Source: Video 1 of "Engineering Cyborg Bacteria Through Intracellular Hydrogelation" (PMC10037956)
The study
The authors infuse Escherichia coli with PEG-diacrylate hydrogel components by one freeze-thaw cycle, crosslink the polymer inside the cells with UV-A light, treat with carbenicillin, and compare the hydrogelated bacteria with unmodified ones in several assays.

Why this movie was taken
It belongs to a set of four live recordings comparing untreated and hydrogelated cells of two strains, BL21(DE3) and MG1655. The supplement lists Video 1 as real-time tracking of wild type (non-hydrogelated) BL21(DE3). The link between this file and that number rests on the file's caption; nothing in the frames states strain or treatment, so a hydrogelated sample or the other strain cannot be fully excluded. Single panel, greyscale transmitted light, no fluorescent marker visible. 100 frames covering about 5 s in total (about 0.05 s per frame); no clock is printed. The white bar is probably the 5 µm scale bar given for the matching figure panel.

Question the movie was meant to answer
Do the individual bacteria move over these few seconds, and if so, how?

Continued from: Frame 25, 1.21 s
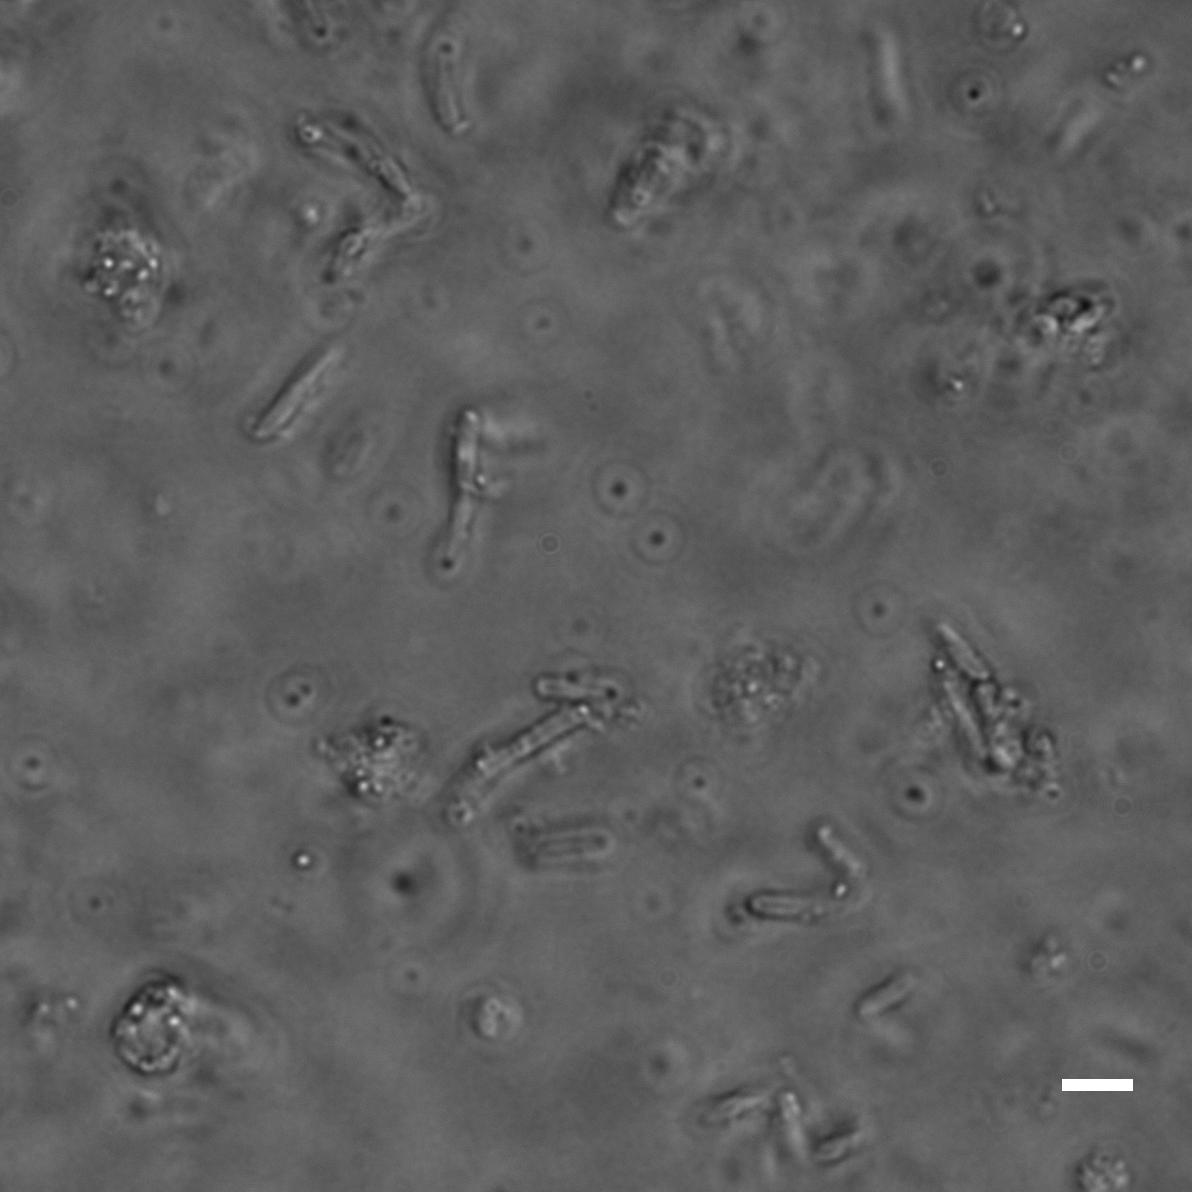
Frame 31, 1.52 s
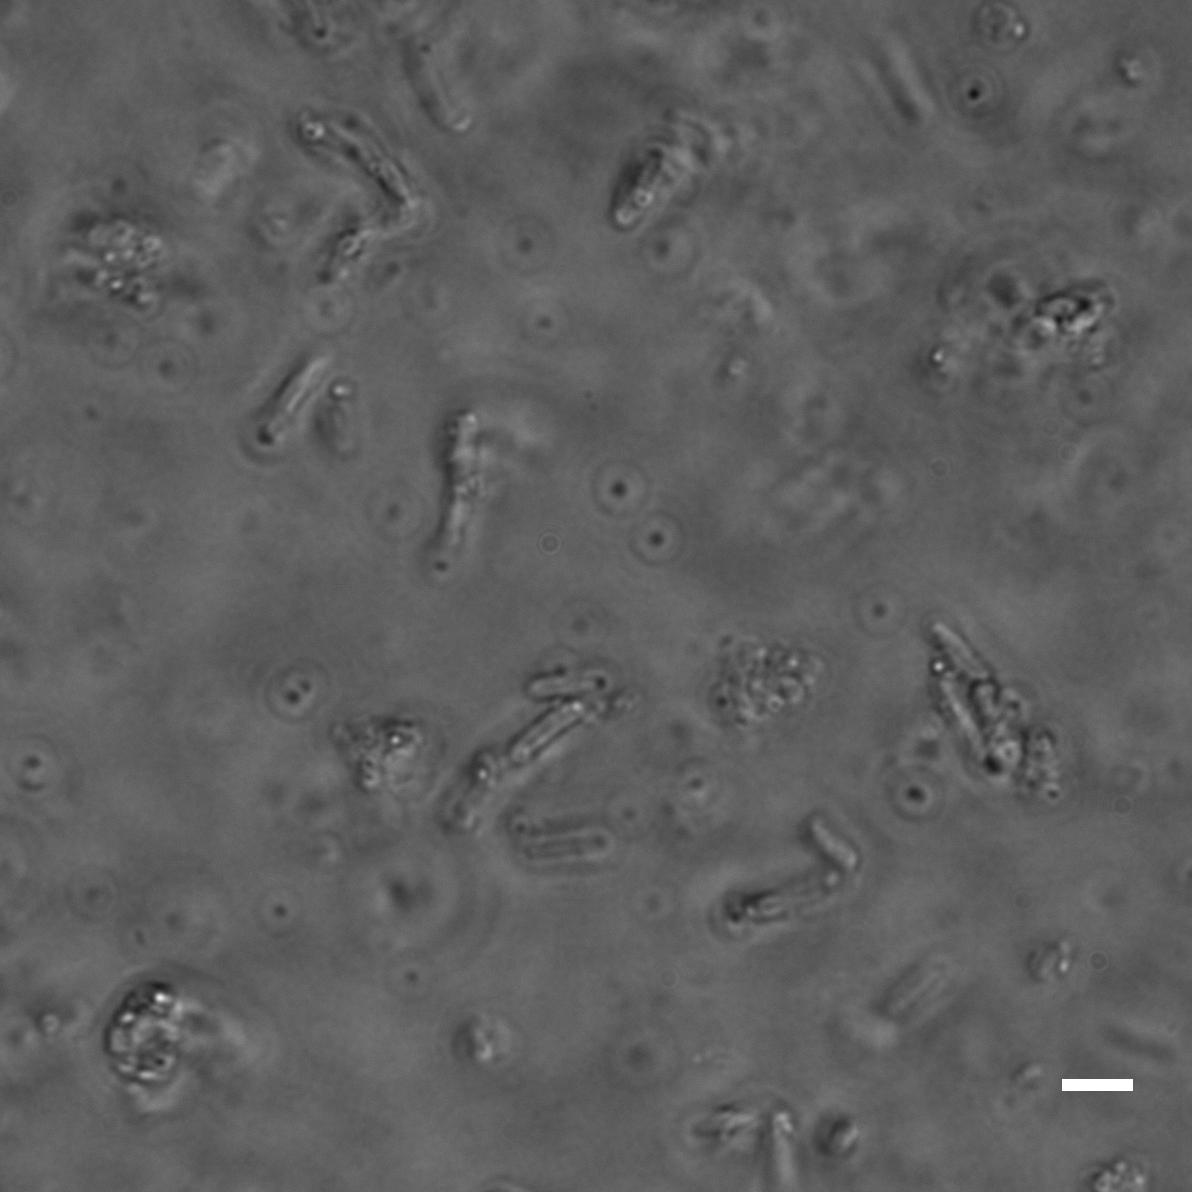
The free rods are still turning back and forth without swimming. The long rod at left steepens by roughly 20° over the first few frames, then swings most of the way back while its centre moves less than 1 µm. A flagellated run would carry the cell along its axis, so this pivoting again favours random driving. The short rod below the V-shaped pair foreshortens and steepens abruptly, then lengthens and blurs about 2 µm away, so much of its turn is probably out-of-plane tilting. In the bottom group, the right-hand rod shortens to an oval, also probably tilting on end.

The lower chain was nearly straight and now bends about 25° midway as its lower cell defocuses. This localised kink suggests separate cells meeting at a compliant polar junction rather than one stiff filament, though tilt may exaggerate it. The V-shaped pair also flexes without parting, and the kinked chain stays put. The turns remain too fast for the stated scale and timing, so weak flagellar activity is not excluded.

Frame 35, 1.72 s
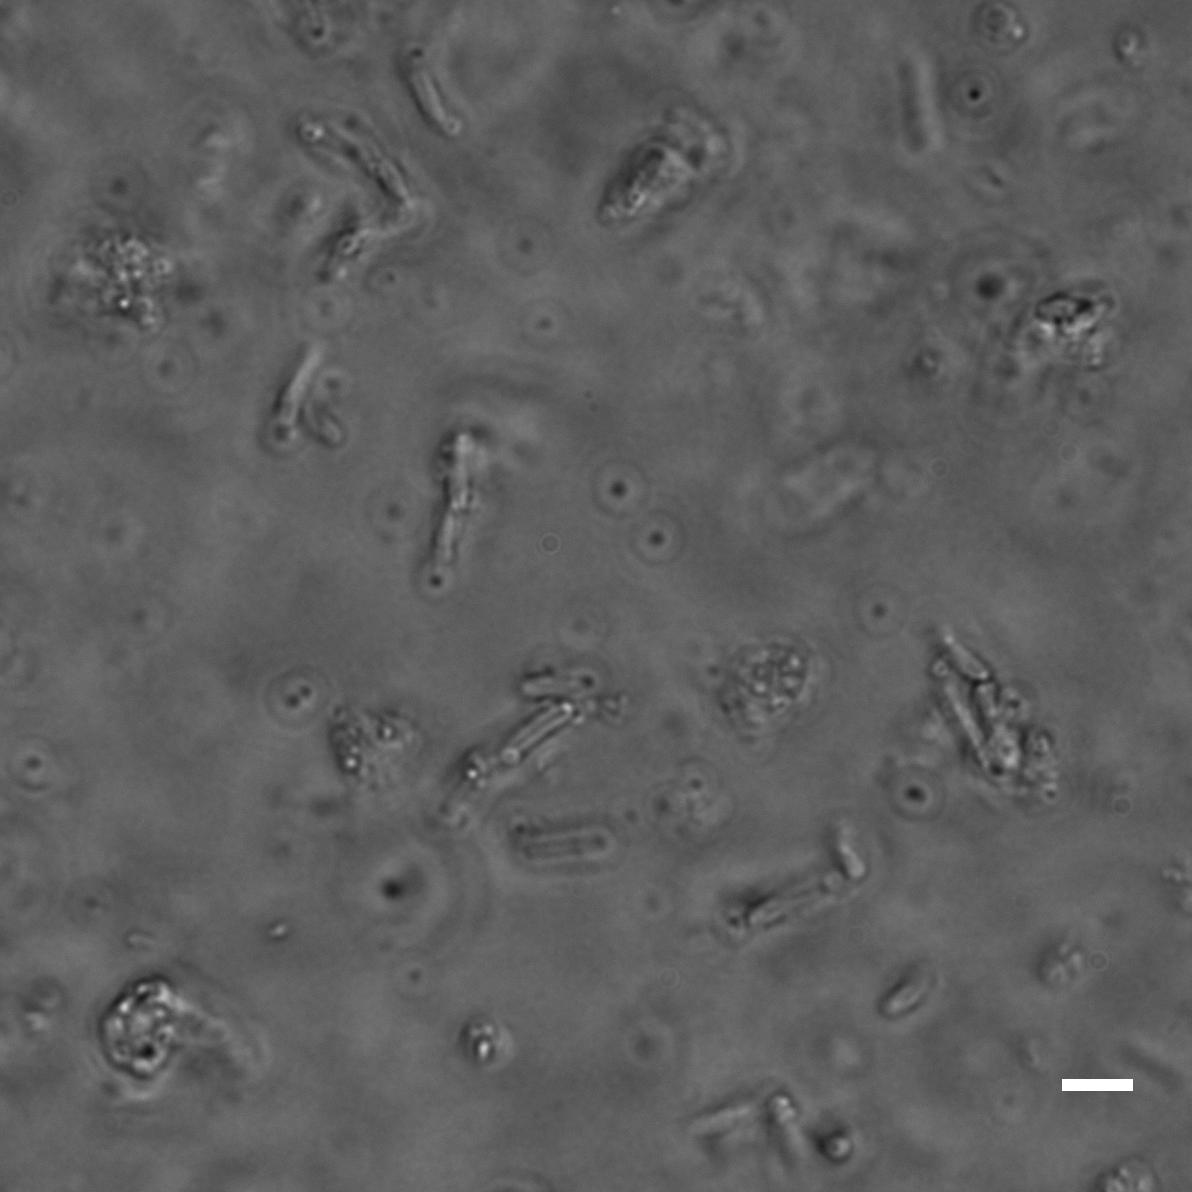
The free rods are still tumbling in three dimensions without swimming. The clearest case is the small rod beside the long rod at left: it shortens to a round, end-on profile over two or three frames, then lies over again as a short oblique rod, with its centre only about 1 µm away. This directly supports the earlier reading that short ovals can be rods standing on end. The long rod itself steepens by roughly 15° while its centre hardly moves, so it again shows no push along its axis.

The V-shaped pair opens by about 30° as its shorter cell swings up progressively over the four frames, while the longer cell barely turns. The cells remain joined, so their polar contact is probably a compliant hinge, although tilt may exaggerate the angle. The central chain drifts about 1 µm lengthwise, but the kinked chain stays fixed. Random driving still fits best; local flow or weak flagellar activity remains possible.

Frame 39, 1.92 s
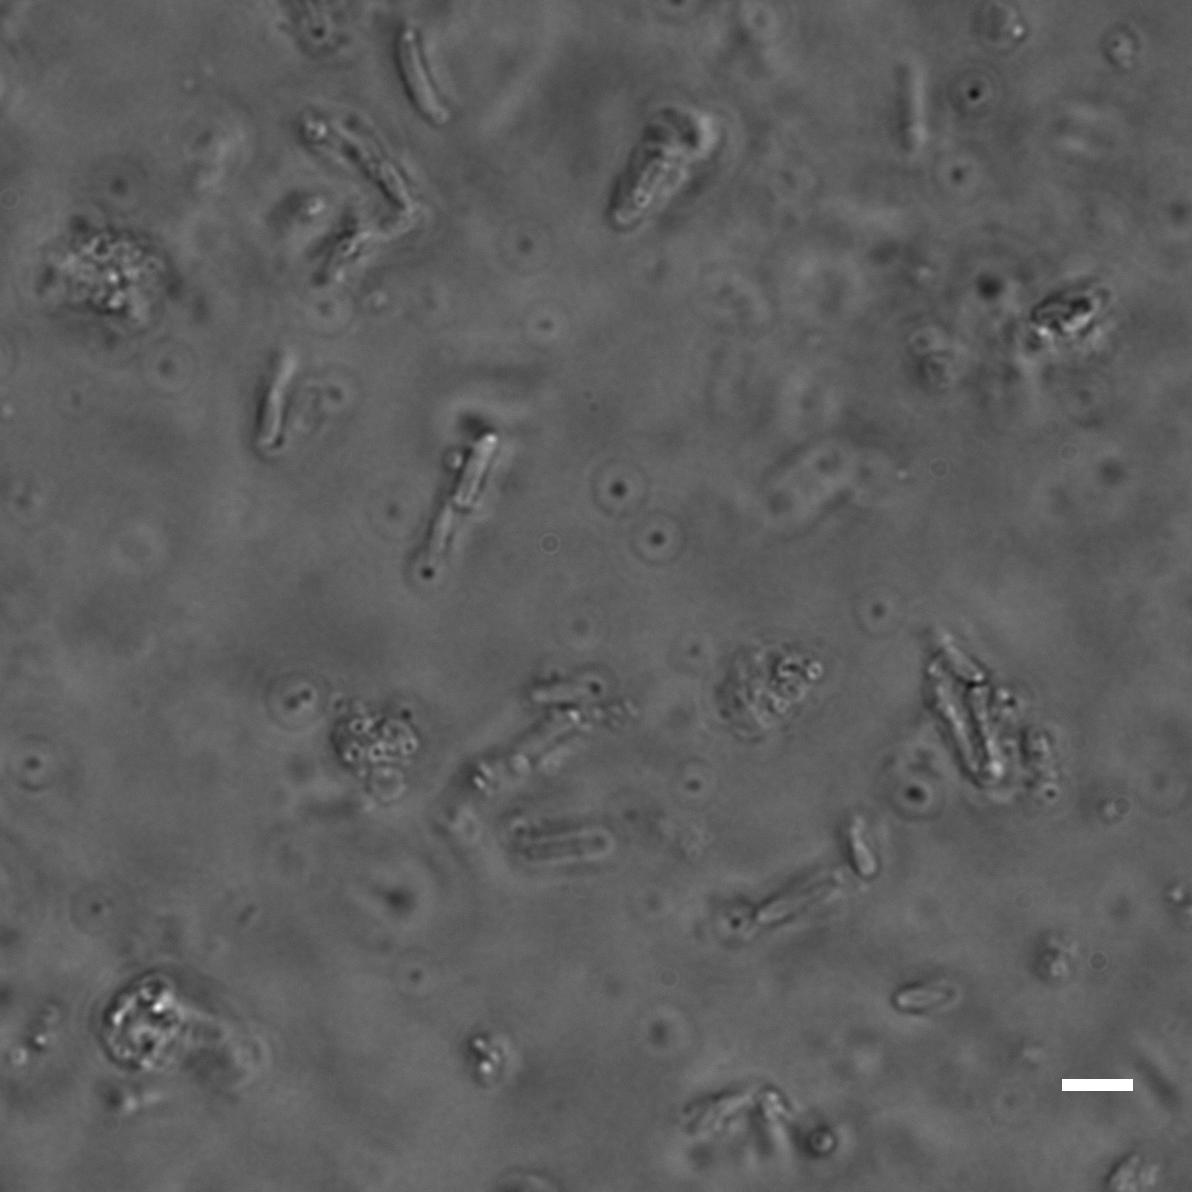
The free cells are still turning in place and changing depth, with no sign of propulsion. The long rod at left steepens by about 10° while its centre drifts about 1.5 µm, mostly sideways; a flagellated run should carry it lengthwise. The small rod beside it passes through vertical, leans the other way and fades out of focus, again a roll in three dimensions. The short rod below the V-shaped pair swings nearly horizontal, mostly in a single frame late in the interval, yet its centre moves only about 1-1.5 µm.

In the central chain, the upper cell turns about 20° and the lower about 10°, bringing them into line as a sharp transverse boundary appears between them. This may be a septum or two abutting poles; either way, the join still flexes. The chain below defocuses, probably by sinking or rising. The horizontal rod beneath it and the kinked chain barely move, so both may be attached to glass. The faster-than-expected turning remains unexplained.

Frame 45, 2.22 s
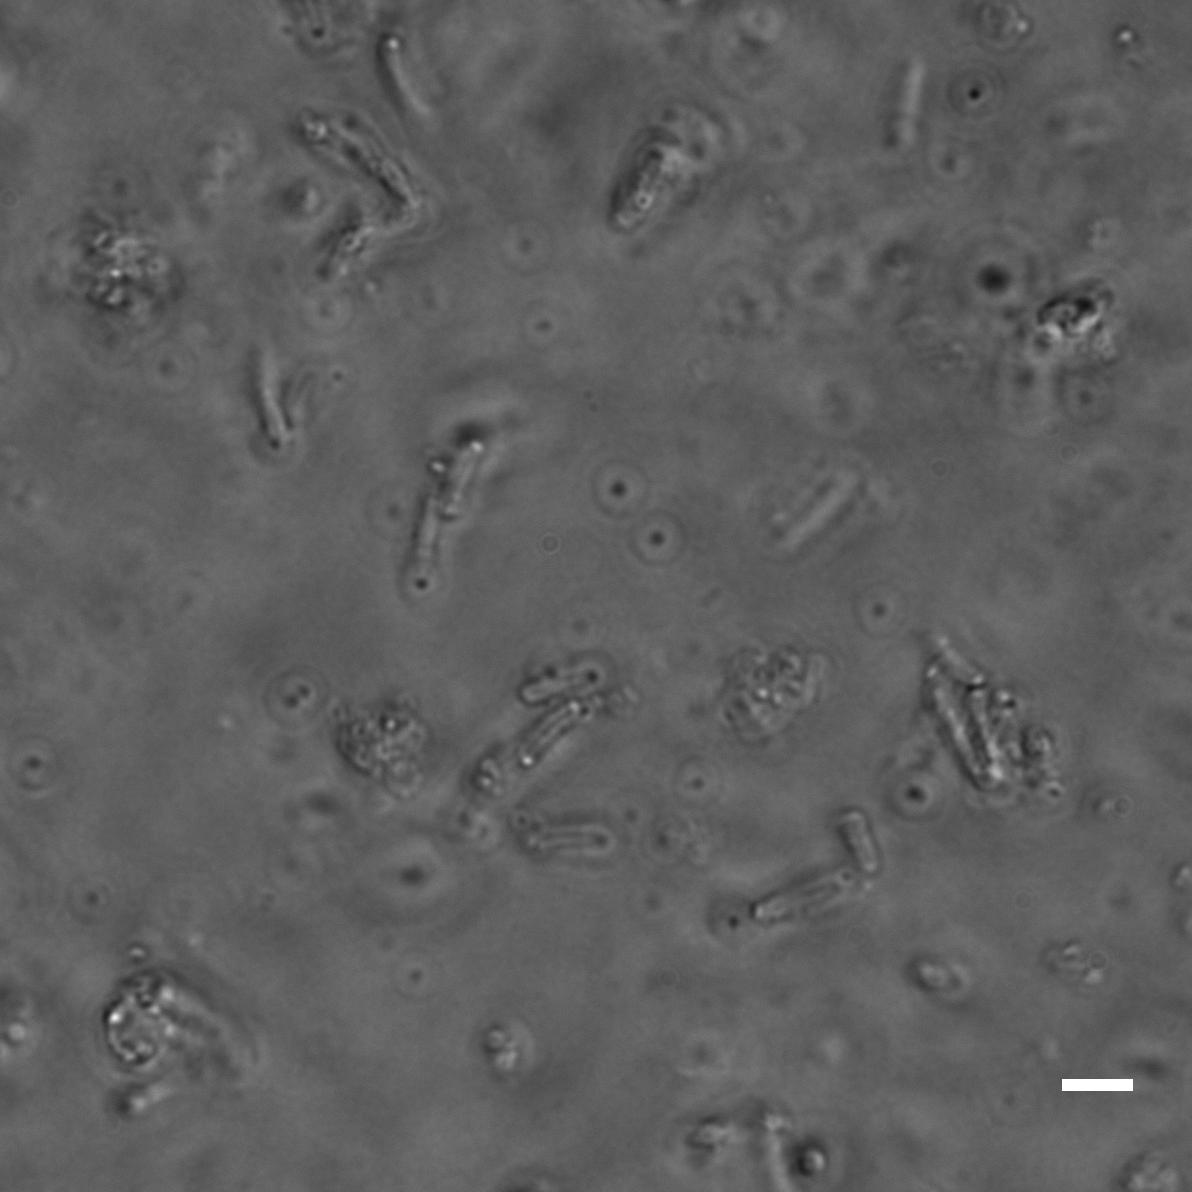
The free cells are still rotating and changing depth without running. The long rod at left swings about 20° through vertical over several frames while its centre moves only about 0.5 µm, again without a push along its axis. The short rod below the V-shaped pair steepens, swings back toward horizontal, then shortens to an oval, ending under 2 µm away. Such reversals fit random driving better than steady flagellar thrust.

Right of the central chain, a diffuse smear resolves into a slender rod as that cell probably rises, sinks or levels into focus. The chain that defocused earlier sharpens again, so its depth change was reversible.

In the central chain, the sharp boundary is lost and the two cells now lie offset, partly side by side. This weakens the septum reading and favours separate cells adhering near their poles, although tilt could produce the overlap. The kinked chain and horizontal rod stay put. Weak flagellar activity and the unexpectedly fast turning remain unresolved.

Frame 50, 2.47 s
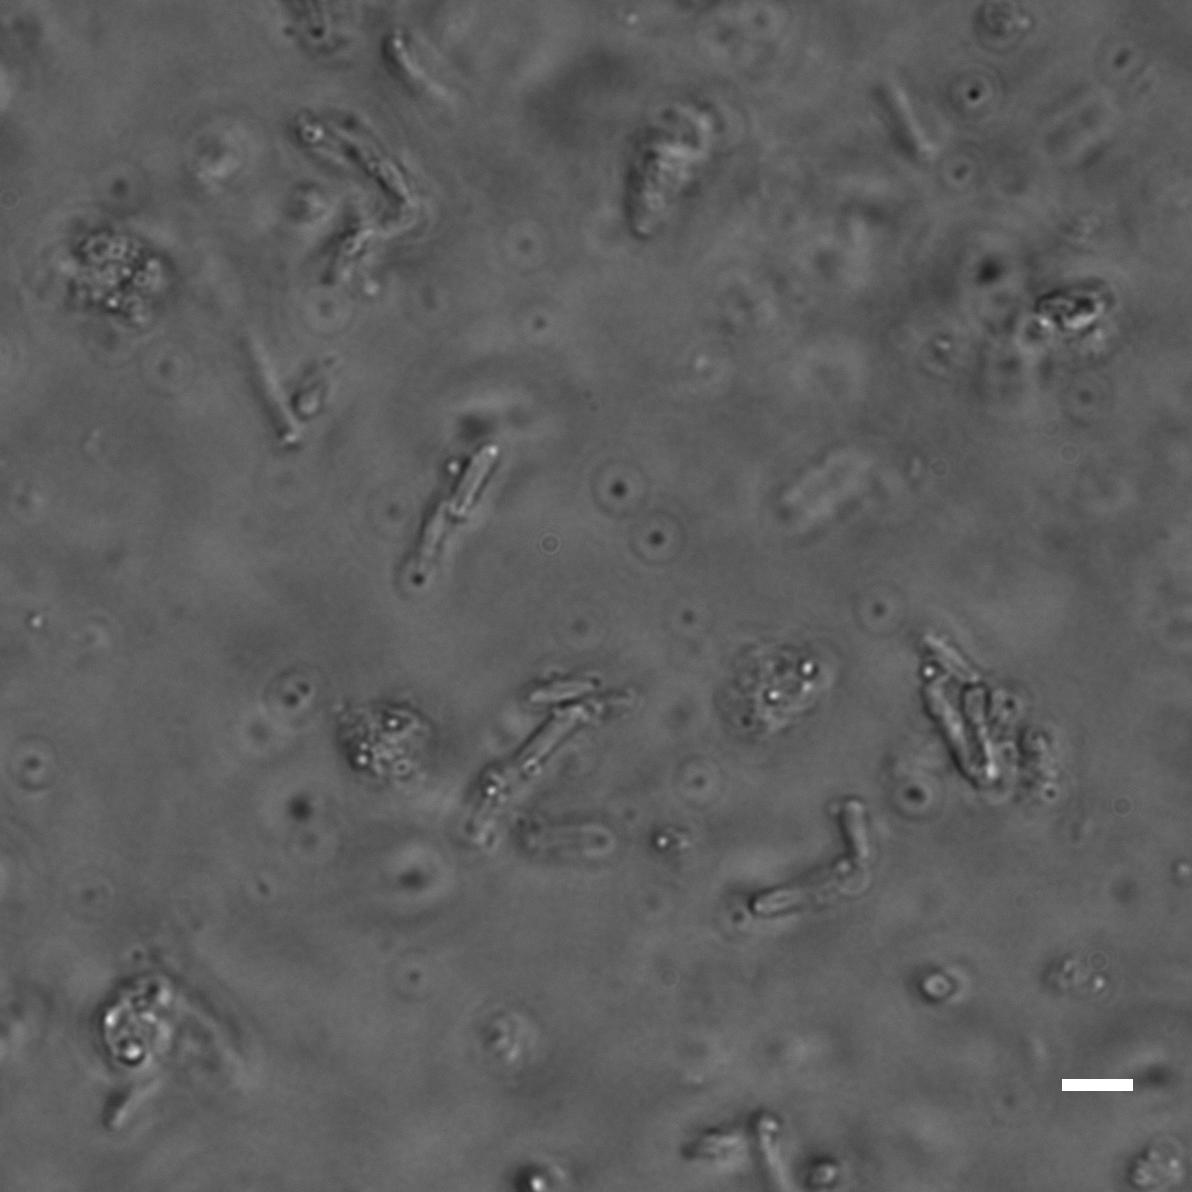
The free cells are still tumbling and changing depth, with no lengthwise run. A second rod near the upper right edge, farther from the edge than the one followed at the start, turns about 40° through vertical, mostly in one direction over several frames, yet its centre shifts only about 1-1.5 µm. The long rod at left tilts, steepens and tilts again. The short rod below the V-shaped pair lies nearly flat, then shrinks within about two frames to a round, end-on profile. These reorientations fit random driving, though their speed still leaves local flow or weak flagellar activity possible.

The slender rod right of the central chain broadens and fades nearly in place, so it is probably leaving focus again. The horizontal rod below the lower chain also defocuses while the kinked chain stays sharp; contrary to my earlier suggestion, it is probably not firmly attached to glass.

In the central chain, the offset cells return nearly to line and the sharp boundary reappears. The contact therefore survived the flexing, consistent with adhering poles, although changing tilt could produce the same view.

